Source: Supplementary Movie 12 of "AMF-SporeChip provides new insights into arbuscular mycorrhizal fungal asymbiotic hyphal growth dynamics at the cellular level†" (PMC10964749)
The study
The authors load spores of arbuscular mycorrhizal fungi, without any host plant, into a transparent PDMS microfluidic device filled with liquid medium. Hyphae grow in a channel about 10 µm high containing micron-sized obstacles of several shapes (circle, Pac-Man, open box, restricted open box), and are filmed by time-lapse.

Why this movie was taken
It is one of the examples of how hyphae behave around physical obstacles. It shows Rhizophagus irregularis strain MUCL 43194. Single greyscale transmitted-light view (the other movies are stated to be phase contrast); no fluorescent marker. The closed outlines are obstacles, the complete one being the Pac-Man shape. In this device germination usually occurs from the cut ends of hyphal remnants; the movie does not label these. The faint irregular line inside the obstacle outline is not explained. One frame every 20 min for 20 h 20 min; clock is hh:mm:ss. Scale bar 100 µm.

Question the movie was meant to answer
How does a growing hypha behave when there is an obstacle in its surroundings?

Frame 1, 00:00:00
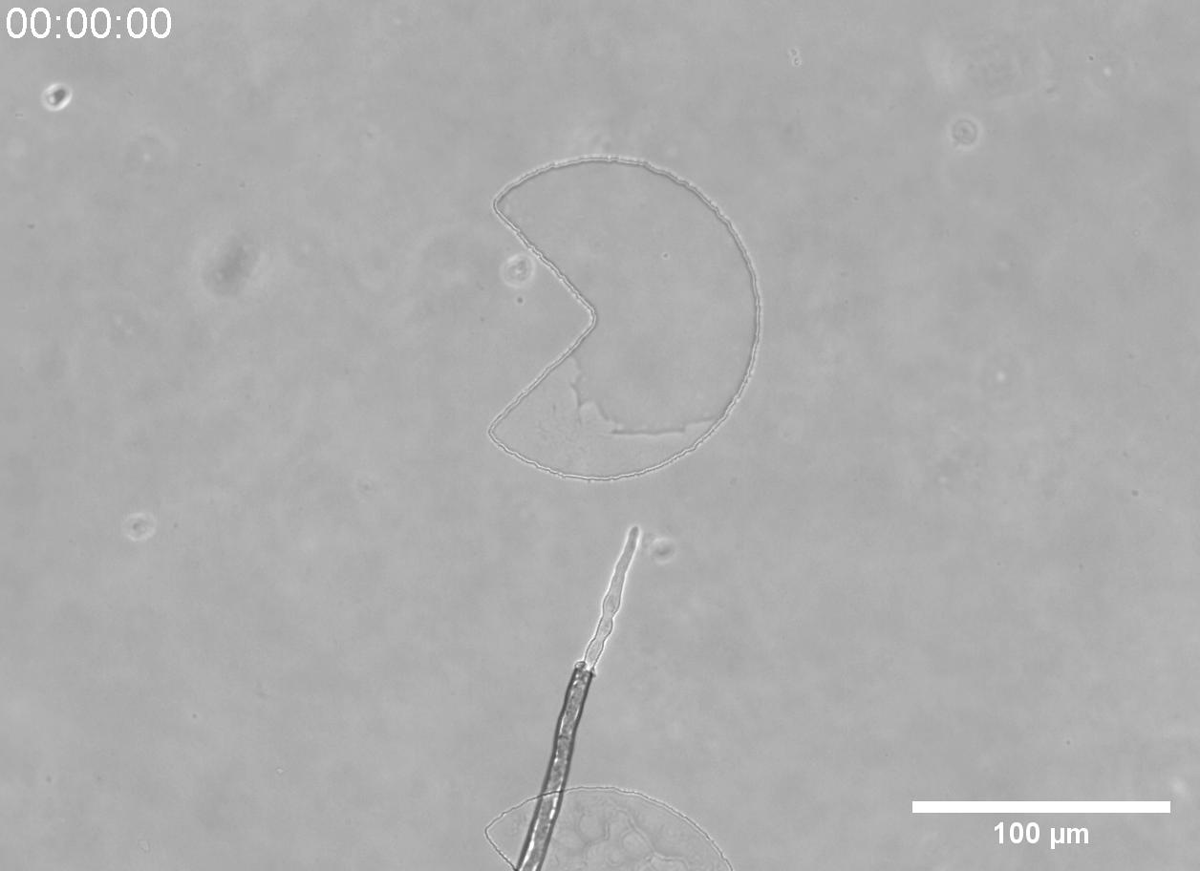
A *Rhizophagus irregularis* hypha is starting out without a host plant, regrowing from what is probably the cut end of an old hyphal remnant. The remnant is the thick-walled, dark tube, about 8 µm wide; from its blunt end emerges a thinner, pale, thin-walled hypha, roughly 55 µm long and tapering to a narrow tip. The join is abrupt, as expected if living cytoplasm has laid down a new wall inside or through the old one.

In arbuscular mycorrhizal fungi generally, hyphae are largely aseptate tubes holding many nuclei in shared cytoplasm. They elongate at the apex, where vesicles deliver membrane and wall material while turgor stretches the soft new wall; behind the tip the wall stiffens. Without a root, this growth must be paid for from stored lipid and glycogen, so each micrometre spent exploring is costly.

The tip now lies about 20 µm short of the convex side of the Pac-Man pillar and points towards it. The experiment asks what contact will do: stall the tip, deflect it along the wall, or induce branching. No branch is visible yet, and one frame cannot show whether the tip is extending. The remnant also overlaps the lower obstacle's outline, so it possibly lies over or under that pillar.

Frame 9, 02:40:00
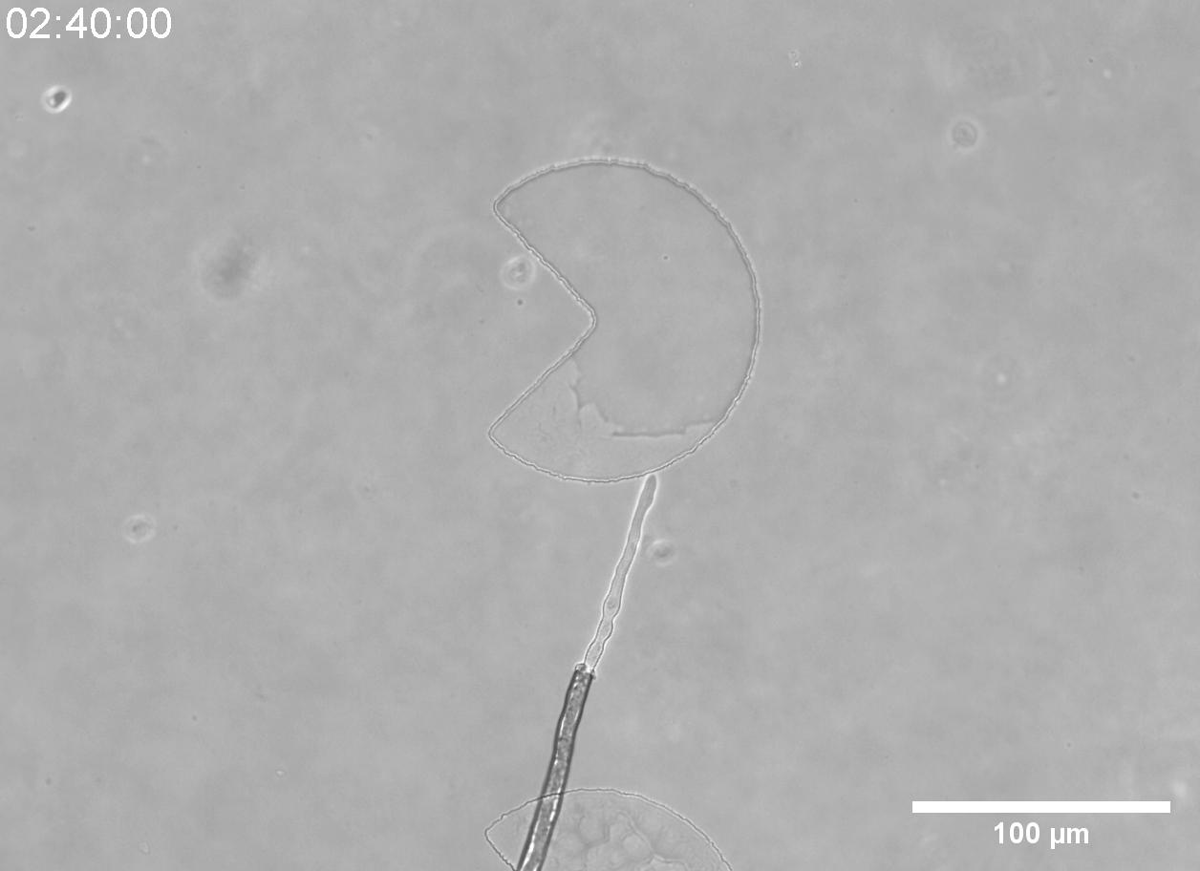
The hypha is alive and extending at its apex: over 2 h 40 min it adds about 20 µm of new tube, growing from roughly 55 to 75 µm, and comes up against the Pac-Man's convex wall. The bulges near the remnant's cut end stay where they were, so the hypha is not being pushed out from behind; new wall is being added near the tip, probably by vesicle delivery and turgor-driven stretching.

The average rate, about 0.14 µm/min, is slow beside the 280 µm/h (nearly 5 µm/min) of leading tips in host-fed networks (PMC11882455), perhaps reflecting dependence on reserves. The tip keeps its heading with no turn or branch before arrival, so nothing here suggests it senses the pillar at a distance.

The last 20 min add about 2 µm, little less than the intervals before, so the wall has not yet visibly slowed the soft apex. The hypha meets the wall steeply, at about 60° to its surface. In Neurospora, hyphae follow a wall met at less than 35° and split when they hit more squarely (PMC6613077); whether an AM hypha obeys the same rule is open.

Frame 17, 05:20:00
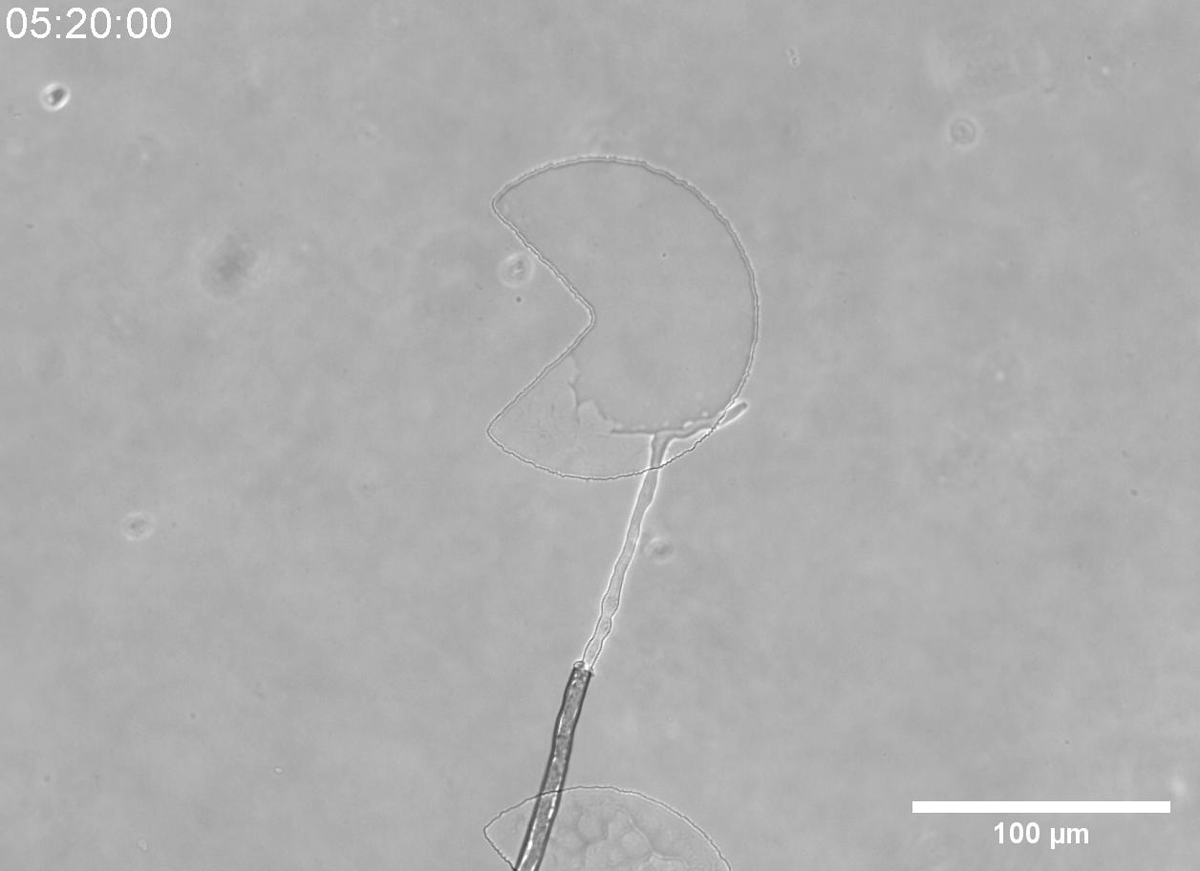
The pillar edge does not stop the hypha: its tip is already across the outline by 03:20 and is turned only at the faint internal line, which it meets at about 75°. The tip has probably squeezed into a shallow gap where the pillar is poorly sealed to the channel surface, with the line marking where firm bonding begins; growth over or under the pillar cannot be seen directly. In another movie of this device a hypha likewise crosses the outline of a pillar that has such an irregular inner line.

At about 04:00 the tip meets this line, then bends sharply, follows it, and is back outside the pillar by 05:20. Because the soft apex can reorient while the older tube stays fixed, the bend is preserved as a record of contact. Two small spots on the line brighten at about 04:40 to 05:00 as the apex passes them, so it is possibly straining the bond. No new branch is visible, so one apex has apparently been redirected.

The hypha adds about 50 µm, rising from roughly 0.1 to 0.5 µm/min, which argues against contact stalling it. Increasing supply of cytoplasm or turgor could explain the acceleration, but neither is measured.

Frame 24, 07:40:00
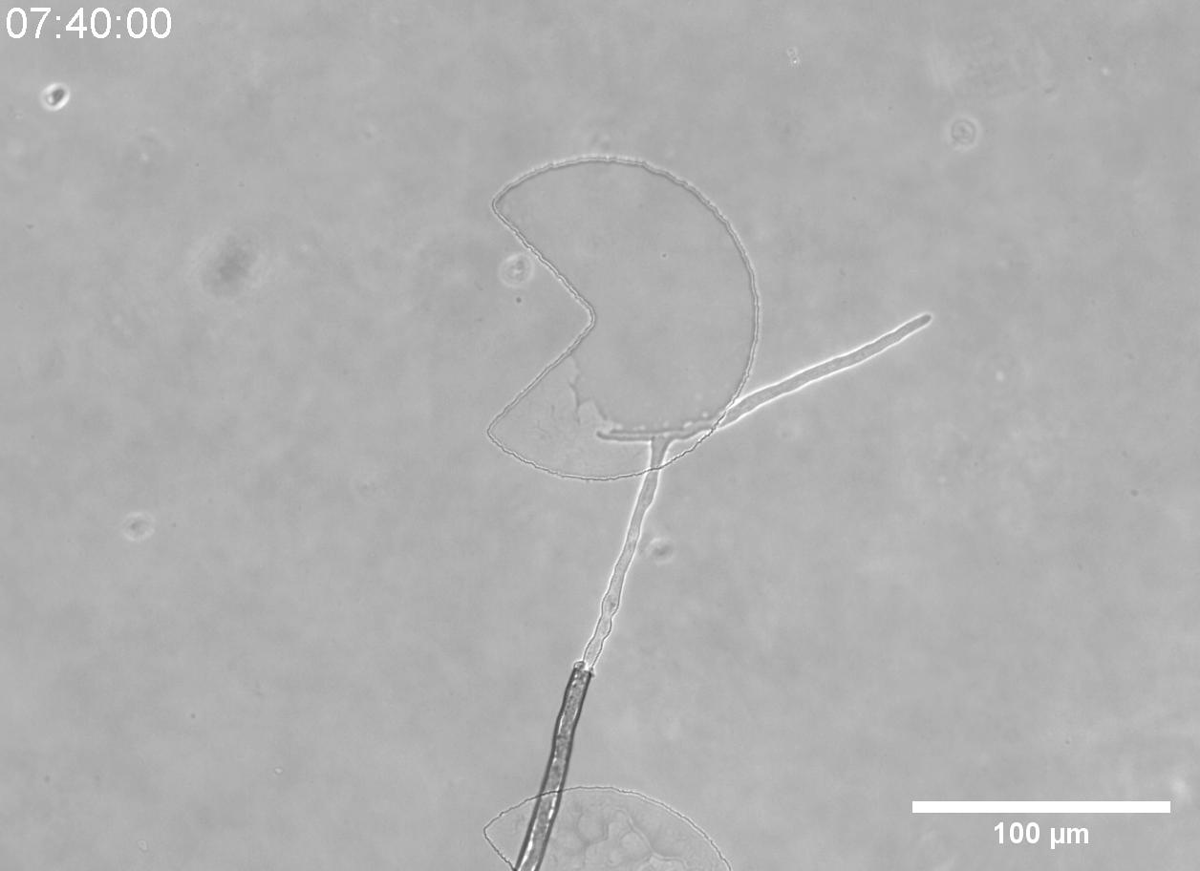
The hypha now has two apices, formed one after the other. The leader has left the pillar and extends through open medium, adding about 80 µm as its rate creeps from 0.5 to 0.6 µm/min. It neither follows the convex wall nor returns to its original heading, but keeps close to the direction in which it emerged. In Neurospora, too, a head-on hit costs the hypha its directional memory (PMC6613077).

From 06:00 a second arm grows out of the bend in the opposite direction, hugging the internal line. It adds roughly 20 µm by 07:20, slowing from about 0.3 to below 0.2 µm/min, and by 07:40 has almost stopped just past the corner where the line turns away. At 05:20 only the bare line was there, so one apex really was redirected first; this branch became visible some 2 h after contact, when the leader had already gone. That looks more like a delayed branch at the contact site than one tip dividing at once, though an early hidden start cannot be excluded.

The arm grows at half the leader's speed or less. Tight space at the corner may be stopping it, or the free apex may draw most of the vesicles; the movie cannot separate these.

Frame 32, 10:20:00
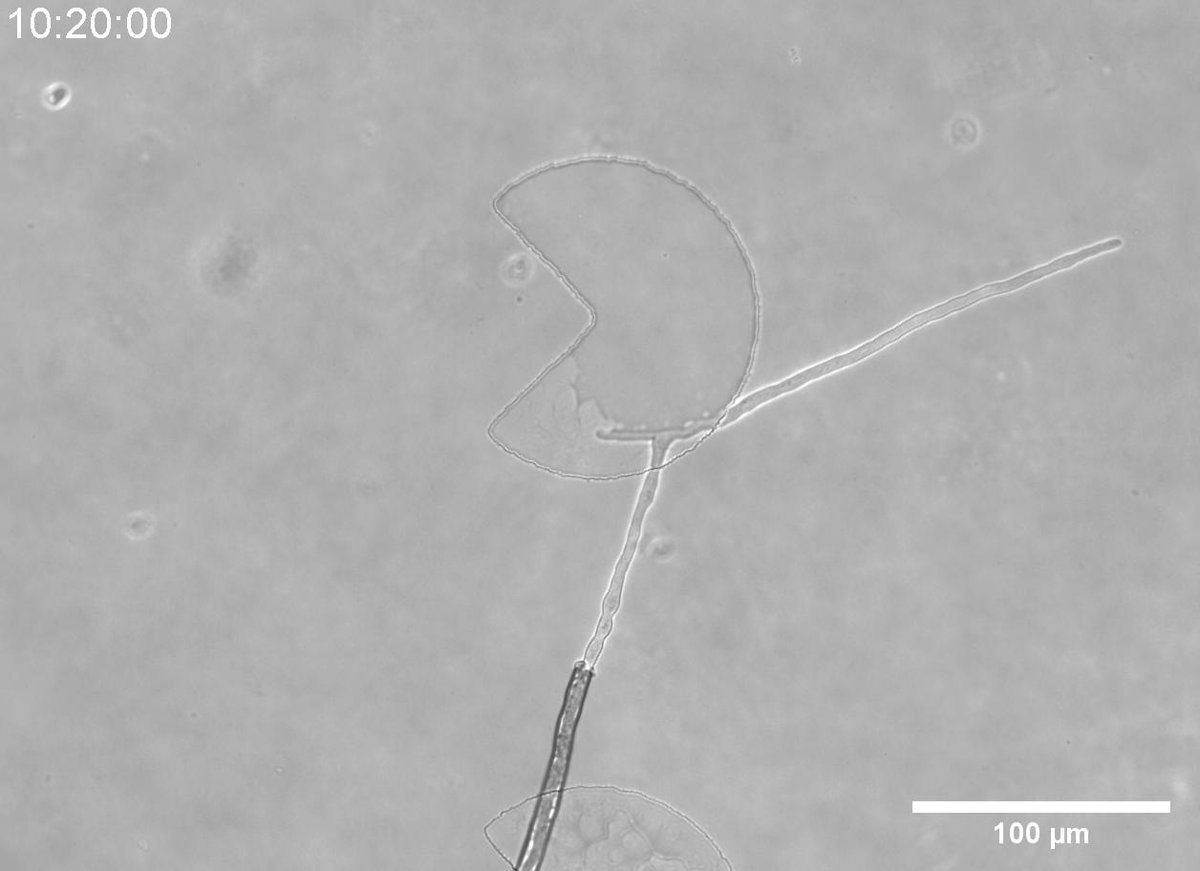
The hypha keeps investing almost entirely in its free apex, which adds about 80 µm while the confined arm stops lengthening measurably. Since the bend and older tube stay in place, the new wall is again being added near the leading tip.

Growth is not steady: the tip advances at about 0.6 µm/min until 09:00, then at roughly 0.3 to 0.45 µm/min. Supply through the lengthening tube may be limiting, or reserves may be shrinking, but normal fluctuation could also explain the slowdown. Diversion into the other arm is unlikely, because that arm does not speed up as the leader slows. The arm grew some 20 µm in this same gap before it stopped, so narrowness alone does not explain the stall. A tighter spot at the line's corner, or loss of supply to that apex, remains possible.

The leader holds its post-contact heading to within a few degrees and makes no new branch. A brief contact has therefore set a lasting new direction, probably through an apical growth machinery that keeps its polarity in open medium.

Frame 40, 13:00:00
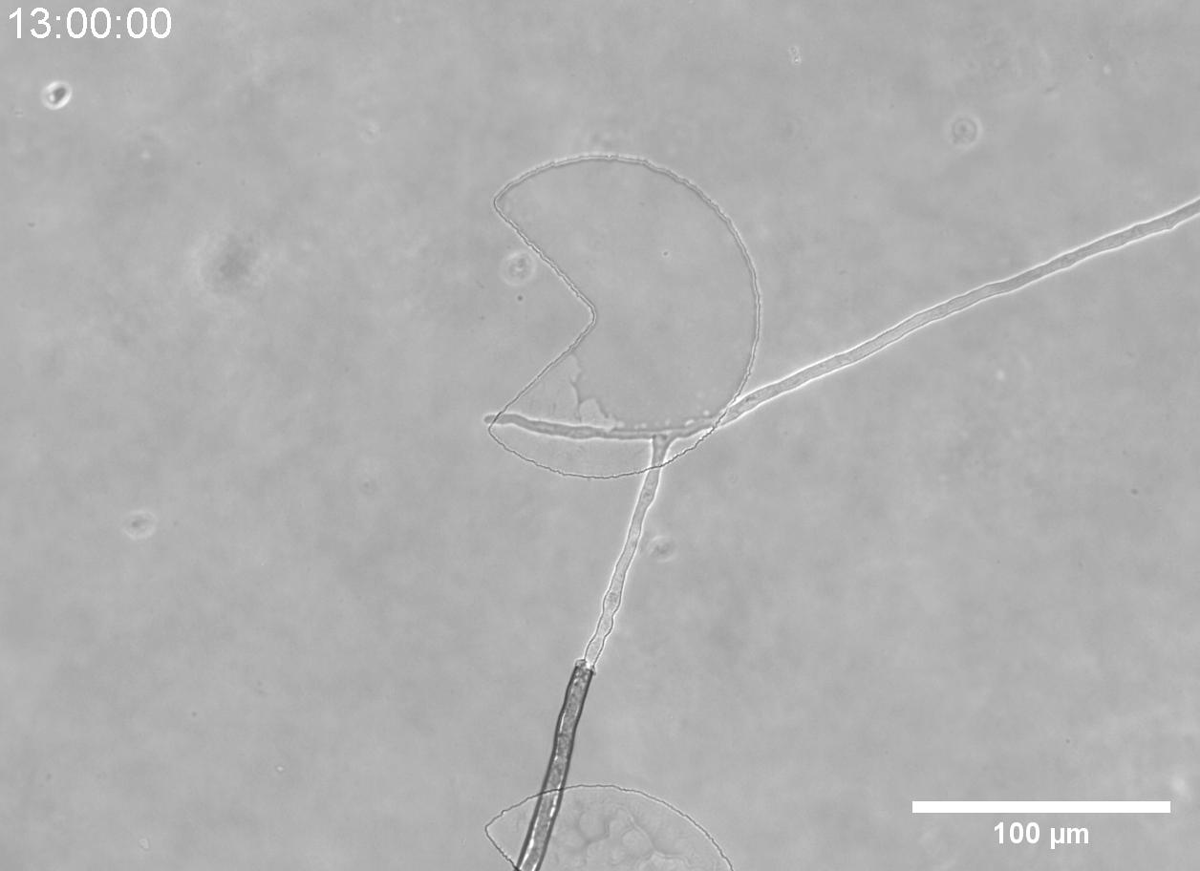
The hypha has reactivated its stalled arm, just as the leader passes out of view. This arm barely moves until about 11:20, adds roughly 2 µm by 11:40 and 5 µm more by 12:00, then runs at about 0.6 µm/min. It gains some 40 µm in all, and its tip now emerges beside the Pac-Man's lower jaw.

The arm leaves the internal line where that line turns toward the mouth, and crosses the gap almost straight. Like the leader, it seems to keep its heading once edge guidance ends.

Reaching leader-like speed while still inside the outline weakens my confinement explanation: the gap alone cannot forbid fast growth. The apex was probably dormant and regained vesicle supply or polarity, though a tight spot at the line's corner could also have delayed it.

The leader's slowdown did not last: it grew at about 0.6 µm/min again before leaving view by 11:20. Its later speed is unknown, so diversion of resources remains untested.

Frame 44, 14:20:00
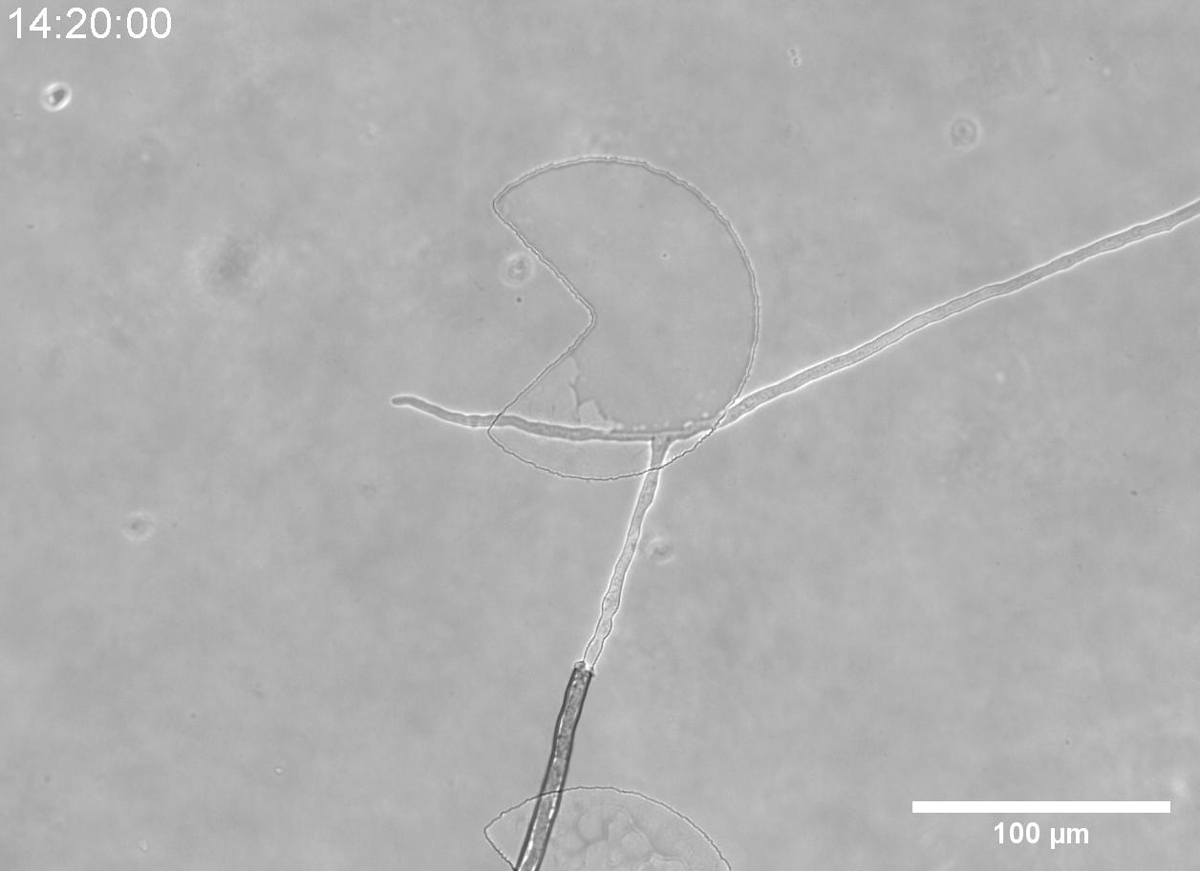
The second arm has changed from an edge-guided branch into a free explorer, extending at its apex about 37 µm beyond the Pac-Man's lower jaw. It grows fairly steadily at 0.4 to 0.5 µm/min, slightly slower than its last speed inside the outline. Release into open medium therefore brings no burst, which further weakens confinement as the main brake on this arm.

My view that it simply keeps its heading needs correcting: it leaves nearly straight, veers about 25° toward the mouth side between 13:20 and 14:00, then swings back by 14:20. No visible obstacle touches the tip, so the site of vesicle delivery probably wandered across the apex, although contact with the channel floor or roof cannot be excluded. The curve stays fixed behind the tip, as expected once wall stiffens.

The arm continues away from the mouth rather than entering it, and no new branch appears. Within view, contact has left one hypha exploring in two nearly opposite directions.

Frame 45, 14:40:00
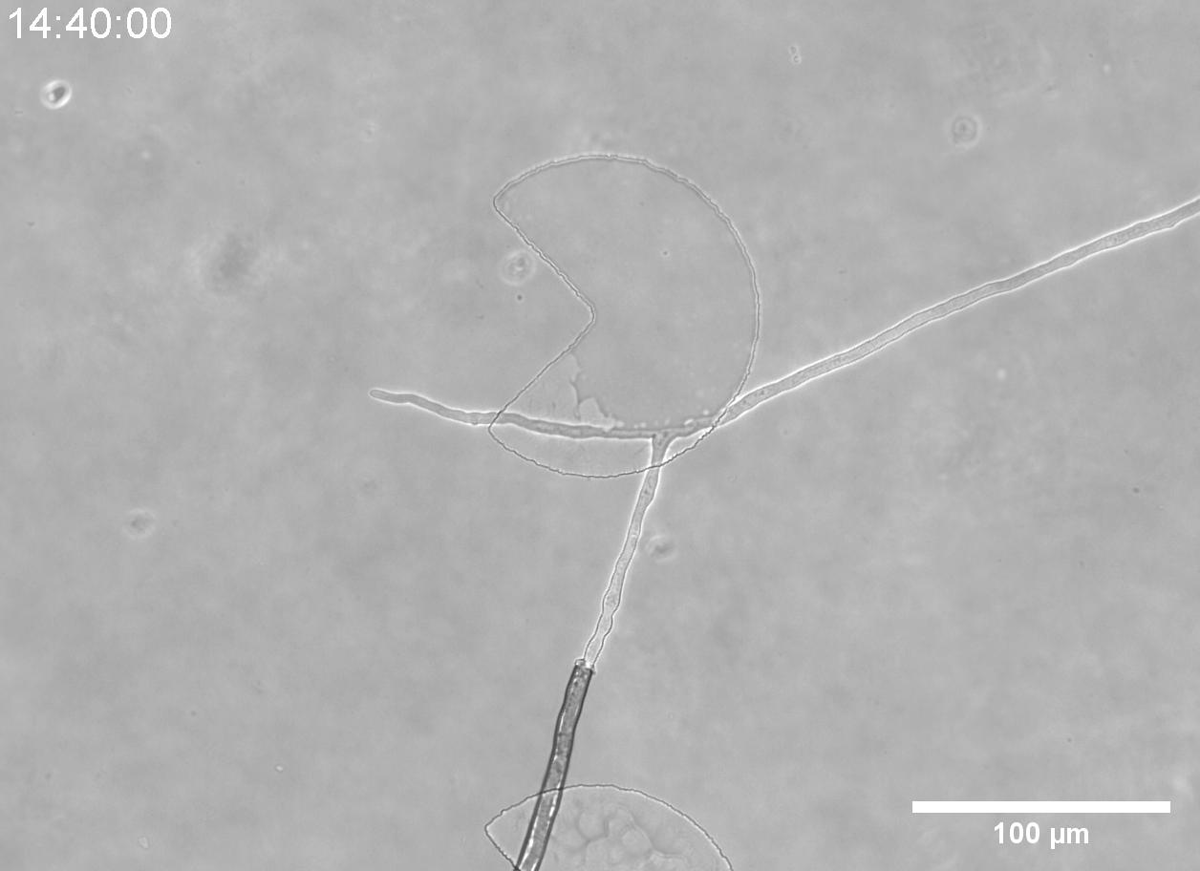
The second arm keeps exploring by apical growth, adding about 9 µm in 20 min and reaching roughly 46 µm beyond the Pac-Man's lower jaw. At about 0.45 µm/min it matches its earlier pace in open medium, so vesicle supply to this apex has probably stayed steady since the arm woke.

The tip holds roughly the heading it took at 14:20, and the shallow curve behind it keeps its shape. This fits my idea of a brief wander of the growth point rather than continued turning. One interval is too short to exclude a further swing.

The leader's older tube keeps its outline, with no measurable thickening and no side branch, as expected of wall that has already set. The granules inside it are arranged differently, so its cytoplasm is probably still mobile, but frames 20 min apart cannot show streaming or its direction. Whether its unseen tip still grows, and so competes with this arm, remains unknown.

